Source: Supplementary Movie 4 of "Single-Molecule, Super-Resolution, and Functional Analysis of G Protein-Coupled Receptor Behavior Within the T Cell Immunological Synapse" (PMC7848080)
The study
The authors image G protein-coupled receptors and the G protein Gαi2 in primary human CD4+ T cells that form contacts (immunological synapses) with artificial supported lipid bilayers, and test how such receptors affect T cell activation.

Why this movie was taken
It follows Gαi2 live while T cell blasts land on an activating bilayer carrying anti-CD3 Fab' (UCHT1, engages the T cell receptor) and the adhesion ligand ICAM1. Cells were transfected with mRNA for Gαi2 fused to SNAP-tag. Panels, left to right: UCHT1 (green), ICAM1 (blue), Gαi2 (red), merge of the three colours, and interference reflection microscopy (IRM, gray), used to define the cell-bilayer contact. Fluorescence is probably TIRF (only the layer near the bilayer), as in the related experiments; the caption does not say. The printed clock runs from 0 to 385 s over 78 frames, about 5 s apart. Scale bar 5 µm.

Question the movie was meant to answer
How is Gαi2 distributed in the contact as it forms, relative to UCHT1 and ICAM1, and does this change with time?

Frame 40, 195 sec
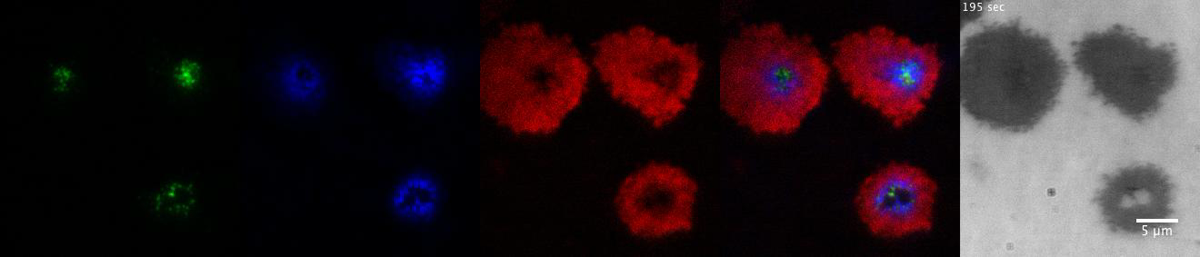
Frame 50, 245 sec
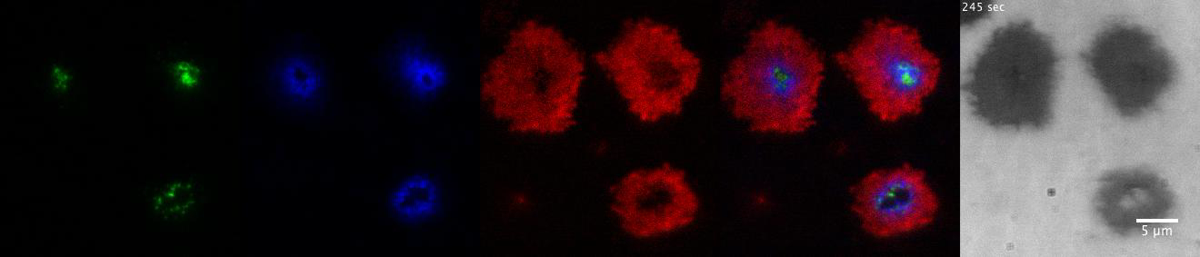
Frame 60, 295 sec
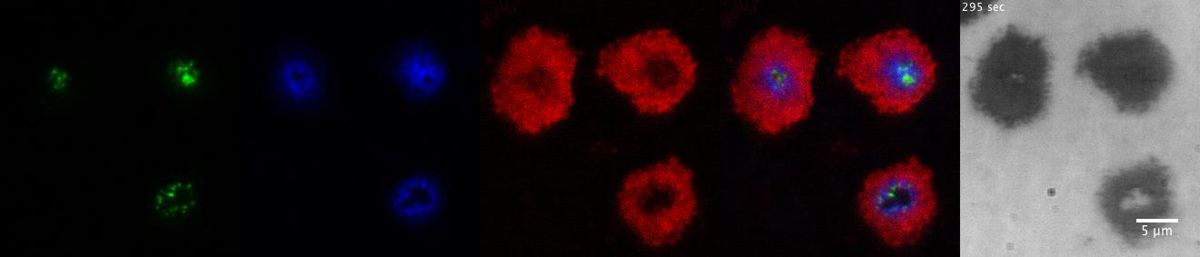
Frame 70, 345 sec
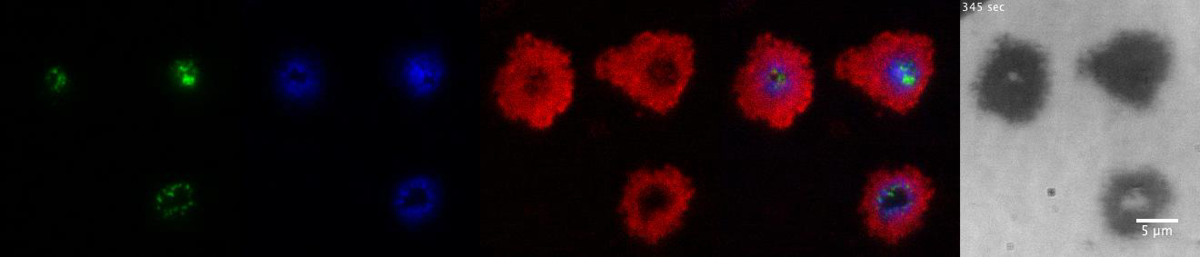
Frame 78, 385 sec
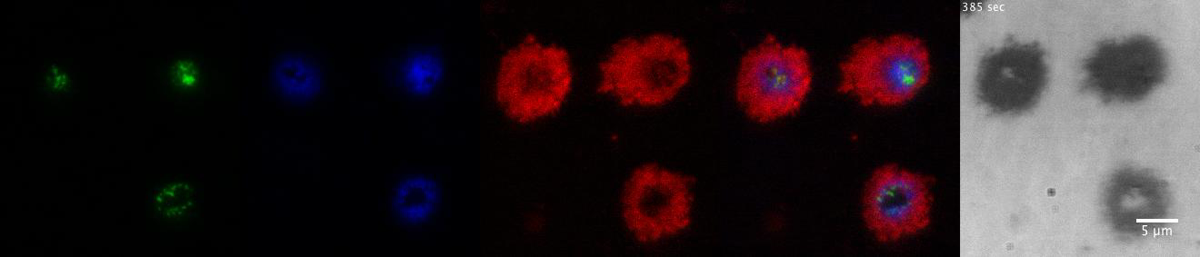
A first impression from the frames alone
Gαi2 refills the core at different times in neighbouring cells, while UCHT1 stays compact. Seen, using the note estimates: the first cell's core rises from about 0.3 to 0.5 of its margin between about 160 and 210 s, the neighbour's from about 0.3 to 0.6 between 250 and 345 s. UCHT1 remains clustered and the third cell's core stays deep, so shared focus or display change is an unlikely full explanation. The neighbour's rise accompanies footprint shrinkage, but the first cell deepened its core while contracting at 75-105 s, so contraction alone is not sufficient. Inference: exclusion relaxes, Gαi2-bearing vesicles arrive beneath the synapse, or new membrane is inserted. This shows a second phase of Gαi2 organisation not predicted by simple lasting segregation.

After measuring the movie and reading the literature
Gαi2 returns to the cleared contact centre
In two of three T cells in one movie, the signalling protein Gαi2, first cleared from the centre of the contact, partly brightens there again minutes later and about 80 seconds apart, for a reason the movie cannot settle.

The cause cannot be tested in this movie: it has no membrane control, no vesicle marker and one imaging depth. What can be tested is whether Gαi2 comes back to the centre of the contact, and in 2 of 3 cells it does.

Gαi2 is first cleared from the centre, where UCHT1 marks the T cell receptor. In the upper-right cell the core then rises from 0.27 to 0.51 of its margin around 178 s. In the upper-left it rises from about 0.2 to 0.5 around 262 s and reaches 0.58. UCHT1 stays compact, and four core definitions agree. The third cell rose earlier, 0.38 to 0.56, then fell to 0.28 as its central membrane lifted off in interference reflection. It is not the steady control the first reader assumed.

A refocus immediately precedes the upper-right rise, yet that core is darkest at the refocus and climbs for about 40 s; later sharpness changes do not move the ratio. Upper-left red quadruples at constant UCHT1, ruling out bleed-through there. The rise survives display gammas from 0.7 to 2.2.

Is the hole filling, or is everything brighter? Both readings have support. On a linear scale, late profiles look like early ones plus a constant. With a UCHT1-centred ring the upper-left deficit hardly changes, 67 to 62; with a margin tied to the moving edge it falls 35%, and upper-right 28%. How much exclusion is lost is therefore unsettled.

Contraction, my first explanation, fails a count. Only 2 of 9 contraction episodes came with a rise of 0.1 or more; upper-right rose at constant area and then contracted without rising. Internal Gαi2 moving near the contact fits the extra core signal best, but no arrivals were resolved, and upper-right's fine-scale match to UCHT1 preceded the rise. Partial relaxation of exclusion is close behind.

The paper says the pattern did not appreciably change, and its summary Figure 9B says depletion becomes more pronounced. Two of three cells here go the other way over 6 min, though its 10 and 30 min snapshots vary. Clearance followed by recovery is known for PI(4,5)P2, PIP5K and actin in killer T cells, and late vesicle delivery for PRL-1. What is left as new is a Gαi2 example in two cells. Two-depth TIRF with a lipid-anchored control would decide.

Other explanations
1. Partial relaxation of exclusion at the plasma membrane (about 30%). For: edge-based deficit falls 28% (UR) and 35% (UL); UR's low-signal pocket shrinks 626 to 405 px; inner-leaflet lipids recover in other synapses. Against: with the UCHT1-centred ring, UL's deficit hardly changes; no clear inward front in zoomed frames.
2. Compaction of the contact (about 15%). For: the UL ratio follows area late (r=-0.93); LR's rise came with area -28%. Against: only 2 of 9 contraction episodes show a rise of 0.1 or more; UR contracted 18%, 17% and 11% with ratio 0.44 to 0.31, 0.49 to 0.50 and 0.50 to 0.48; LR -14% with 0.45 to 0.27; UR rose without contraction.
3. Focus, display or bleed-through artefact (about 10%). For: the refocus precedes UR's rise; display gamma unknown. Against: different times per cell, ratio not linked to sharpness, constant UCHT1 in UL, survives gamma 0.7-2.2.

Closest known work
PMC6162341 (passages opened): nearest. In CTL synapses PI(4,5)P2, PIP5K and actin are depleted within about 2 min and return at about 8 min. Same: inner-leaflet components cleared, then recovering. Different: CTL-target conjugates, no Gαi2 in the passages read, recovery later than 3-4.5 min. PMC4448150 (passages opened): centrosome in the TIRF field at 2.5-7.5 min, actin back by 15 min. PMC6255827 (passages opened): CAAX-containing PRL-1 arrives early and later from pericentriolar vesicles; different protein. PMC7848080 (source, opened): Gαi2 exclusion, described as stable. PMC7614748 (abstract opening only): TCR shed in ectosomes; relevant to vesicles in the cleft. New: the Gαi2 case and per-cell timing, in 2 of 3 cells.

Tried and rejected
Withdrawn from my first draft: contraction as the main cause (2 of 9 episodes), and 'the deficit is kept' as a firm result (depends on margin definition and display gamma). Rejected: bleed-through; shared focus as full cause; broad out-of-focus glow; purely multiplicative brightening on a linear display. LR rejected as a membrane-contact control because of its IRM gap. Fine-scale match to UCHT1 rejected as proof of vesicle arrival.

